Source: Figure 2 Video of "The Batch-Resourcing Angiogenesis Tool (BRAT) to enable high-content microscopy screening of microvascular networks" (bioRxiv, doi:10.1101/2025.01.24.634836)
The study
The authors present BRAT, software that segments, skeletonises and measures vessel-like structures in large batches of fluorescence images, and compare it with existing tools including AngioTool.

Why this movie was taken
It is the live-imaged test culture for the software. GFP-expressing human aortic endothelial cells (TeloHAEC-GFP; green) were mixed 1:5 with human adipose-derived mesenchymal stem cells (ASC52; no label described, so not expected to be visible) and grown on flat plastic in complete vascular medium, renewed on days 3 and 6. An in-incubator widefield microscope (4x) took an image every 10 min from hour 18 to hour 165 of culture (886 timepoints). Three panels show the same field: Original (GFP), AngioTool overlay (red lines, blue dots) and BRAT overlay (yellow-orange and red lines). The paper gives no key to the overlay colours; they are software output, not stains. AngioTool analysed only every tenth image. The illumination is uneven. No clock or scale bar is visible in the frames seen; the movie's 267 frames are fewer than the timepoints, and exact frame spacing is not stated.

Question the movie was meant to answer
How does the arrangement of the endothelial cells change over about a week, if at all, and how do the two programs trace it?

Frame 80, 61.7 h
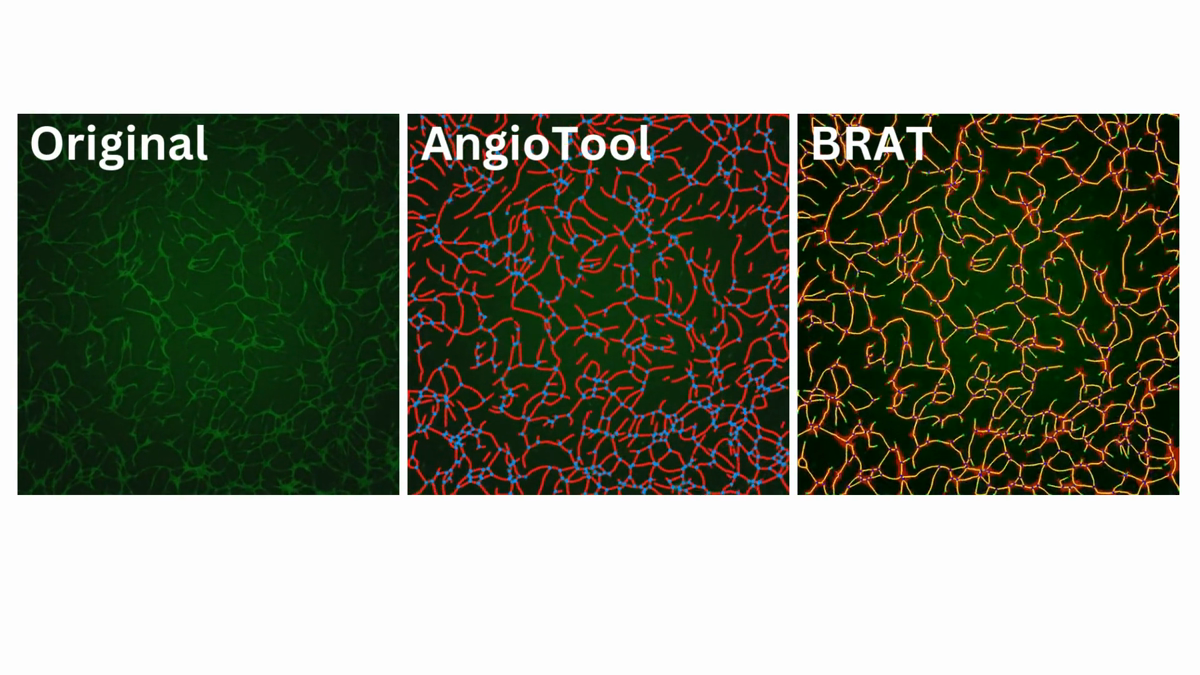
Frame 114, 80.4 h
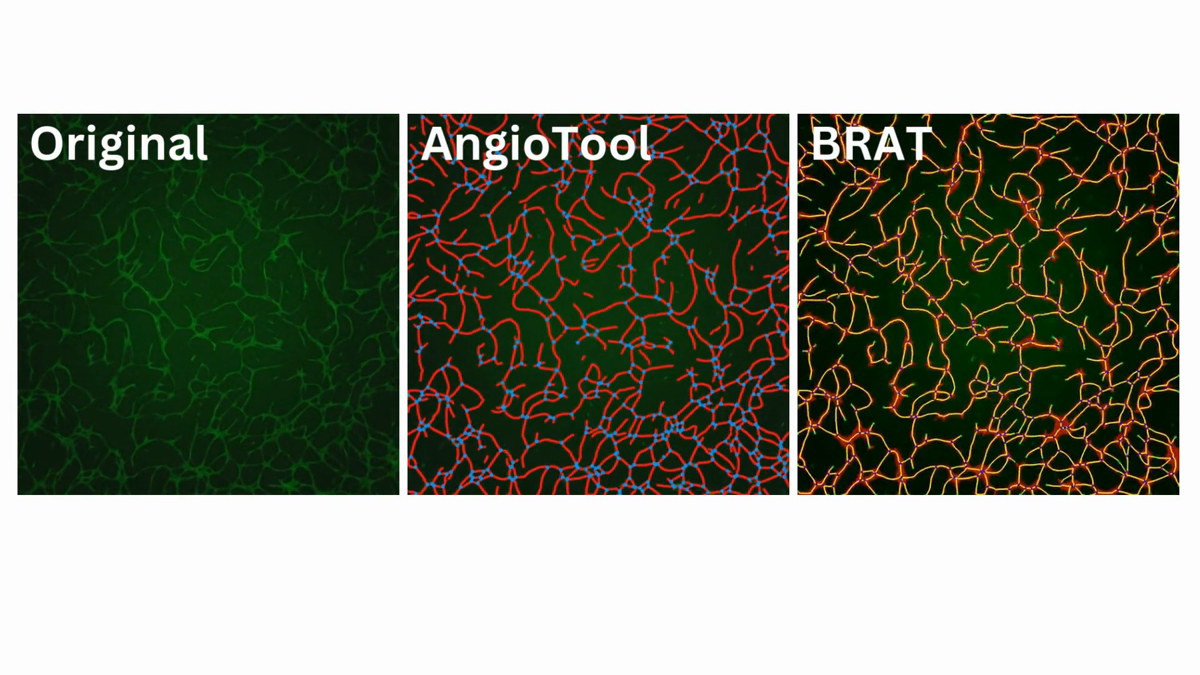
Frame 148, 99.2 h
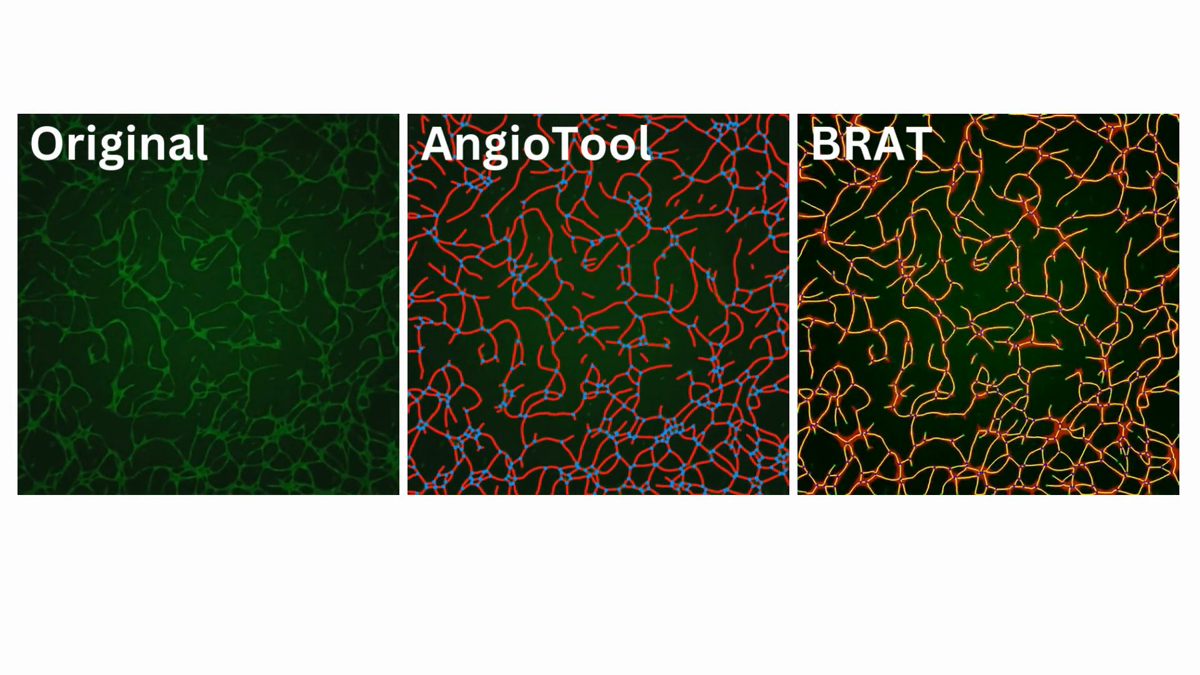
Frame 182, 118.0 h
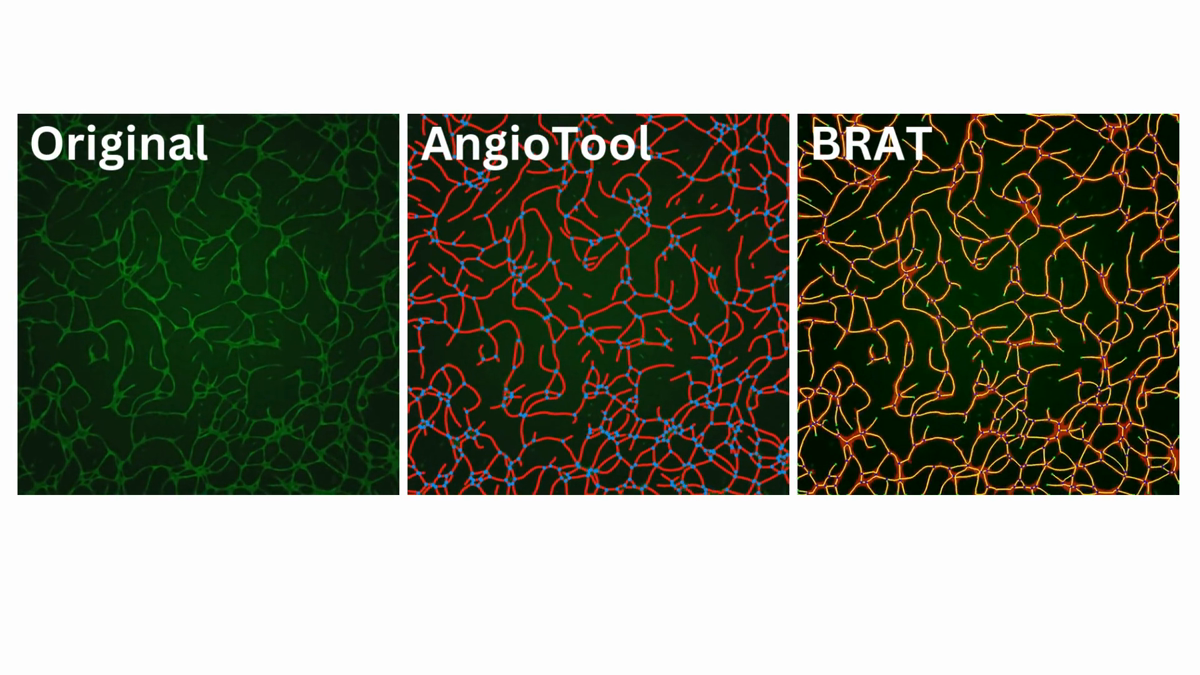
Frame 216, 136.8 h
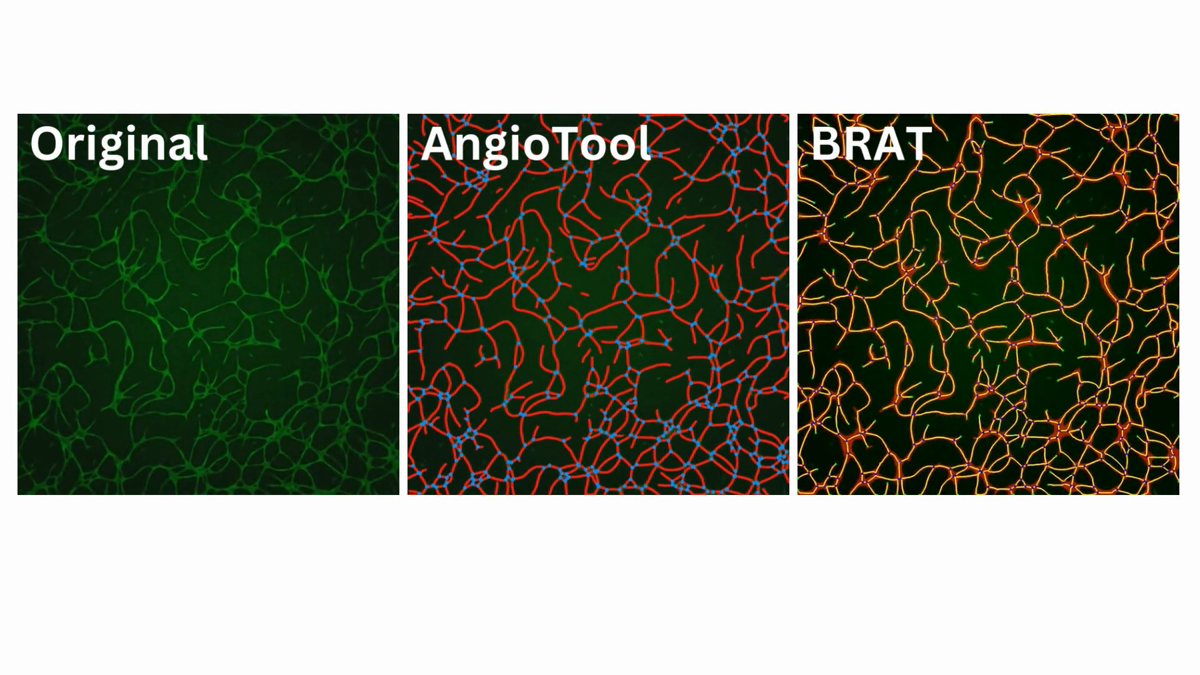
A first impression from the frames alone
Endothelial GFP rises for more than a day after a probable medium change, without matching network growth. Seen (earlier notes): GFP in the cords drifts down until about 86 h. It turns upward a few hours after a one-image sideways shift, rises by more than half by about 120 h, then falls slowly again. The rise occurs in every region, including a hook with no second connection, and the background barely changes. Cords, loops and gaps mostly keep their places. Inference: each cell probably gains GFP or thickness after refeeding, so the reporter follows nutrient or serum state and not network remodelling. If so, refeeding could bias any intensity-thresholded network measure. The movie has no unfed control, and the GFP panel ends too soon after the second shift to show a repeat.

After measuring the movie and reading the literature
Feeding brightens vessel-forming cells more than the network grows
In one filmed culture, the green label in strands of blood-vessel cells rose by about 40-50% over the day after a medium change while the network changed much less, so a fixed-brightness measurement could mistake brighter cells for more vessel.

Three tests cannot be run: unfed wells, cell counts, and GFP through the second feeding. Cause and mechanism are therefore inferred, from one culture and one feeding.

The brightening itself is real. Cords defined before it began go from 28.0 to 39.3 grey levels and back to 30.1; a mask also requiring presence at the peak gives 28.5 to 43.4. Nine of nine regions rise, and 70 of 71 cord pieces, against 16 of 71 in a comparison before feeding. Background falls slightly.

The timing needed correction. The sideways jump appears at frames 120 and 264 in the GFP panel but 112 and 248 in the BRAT panel, so the panels play at different rates. The paper's lines put medium changes near 76.3 and 147 h; fixing frame 120 at the first predicts 146.8 h for frame 264. The 'probable' medium change is thus effectively confirmed. The rise runs from about 78 to 106 h, half complete 11 h after feeding.

It is mostly not network growth. Summed green rises 79% with little change in width. A fixed threshold would report area rising from 13.6 to 20.9%; a brightness-scaled one, 17.9 to 19.0%. Remodelling does continue.

'Each cell' is too wide. Of truly detached objects, 14 of 19 brightened: all 9 larger ones, but only 5 of 10 specks. My earlier 16 of 16 was biased by choosing objects at the peak. The gain was nearly constant per pixel rather than proportional, and summed signal also rose early without a medium change. More cells per cord therefore remains a serious rival.

The worry about threshold bias is supported by the paper's supplement. REAVER, globally thresholded, gives area near 8% at the first feeding, 12.3% about a day later, 10% at the second and 13% at the end. This parallels the GFP curve and turns upward after two of two feedings, but it is indirect. BRAT, locally thresholded, changes less (about 23 to 24%), and its prompt jump at feeding precedes the GFP rise, so brightness does not explain it.

The authors report the post-feeding increases in area, length and diameter and suggest growth or condensation; they do not plot intensity. Feed-driven protein pools are known in beta cells, so the likely mechanism is ordinary.

Decisive test: raw images through day 7, staggered feeding, unfed wells, nuclear counts and a second reporter. Practical message: do not score vessel area by a global GFP threshold across feedings.

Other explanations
1. More endothelial cells within existing cords (proliferation or recruitment; the authors' 'increased cell growth'): about 28%. For: +79% summed signal in 30 h is within reach of a doubling; cells are not resolved; small detached specks brightened in only 5 of 10. Against: all 9 larger detached objects rose, and cord signal falls again by 20-23% without visible loss of cords.
2. Condensation as the main cause: about 3%. Width barely changes and summed signal rises.
3. Focus or plate shift: about 4%. Sharpness ratio 0.77-0.75 at onset, 0.85 only later; slow rise, not a step. May contribute to the prompt BRAT jump.
4. Lamp, exposure or display rescaling: about 5%. Background flat or falling, half of the specks unchanged or dimmer; offset rescaling cannot be fully excluded without raw images.
5. pH, bleaching or clearer medium: about 5%. pH and optics should act in minutes; fresh riboflavin or pyridoxal would speed EGFP bleaching (PMC3528736). Restored oxygen for GFP maturation remains possible as a variant of the best explanation.

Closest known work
Nearest: the source preprint 10.1101/2025.01.24.634836 (opened): same culture and feeding-linked rise in area, length and diameter. New here: the GFP rise itself, its slow time course, the corrected clock, and its parallel with REAVER.
PMC10302188 (opened, passages): fresh medium raises proinsulin in beta-cell lines within 1-2 h through eIF2-alpha dephosphorylation, then it falls. Same: feed-driven rise and fall of a protein pool. Differs: short-lived specialised protein, other cells, no GFP imaging.
PMC3528736 (opened, passages): medium vitamins hasten EGFP bleaching. Same: medium affects GFP signal. Differs: bleaching; opposite expected direction.
PMC6468051 (opened, passages): live-imaged endothelial tube assay with automated analysis; passages found did not address feeding and intensity.
Ten title-and-abstract searches found no paper on this exact case.

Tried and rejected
First region crop included white border; a check intensities discarded and redone. My earlier count of 16 of 16 isolated objects used objects chosen at peak brightness, which biases towards brightening; replaced by objects chosen before the rise with a pre-feeding control, which gave the weaker 14 of 19. Reading GFP through the BRAT overlay to test the second feeding: red-fill green did not reproduce the first rise, so it fails as a control; unlabelled specks in that panel did (about 16 -> 33) but only after more than 12 h, and they showed no rise, rather a fall (26 -> 23), in the 10 h after the second change. That is uninformative, not supportive. No exact match in checks.

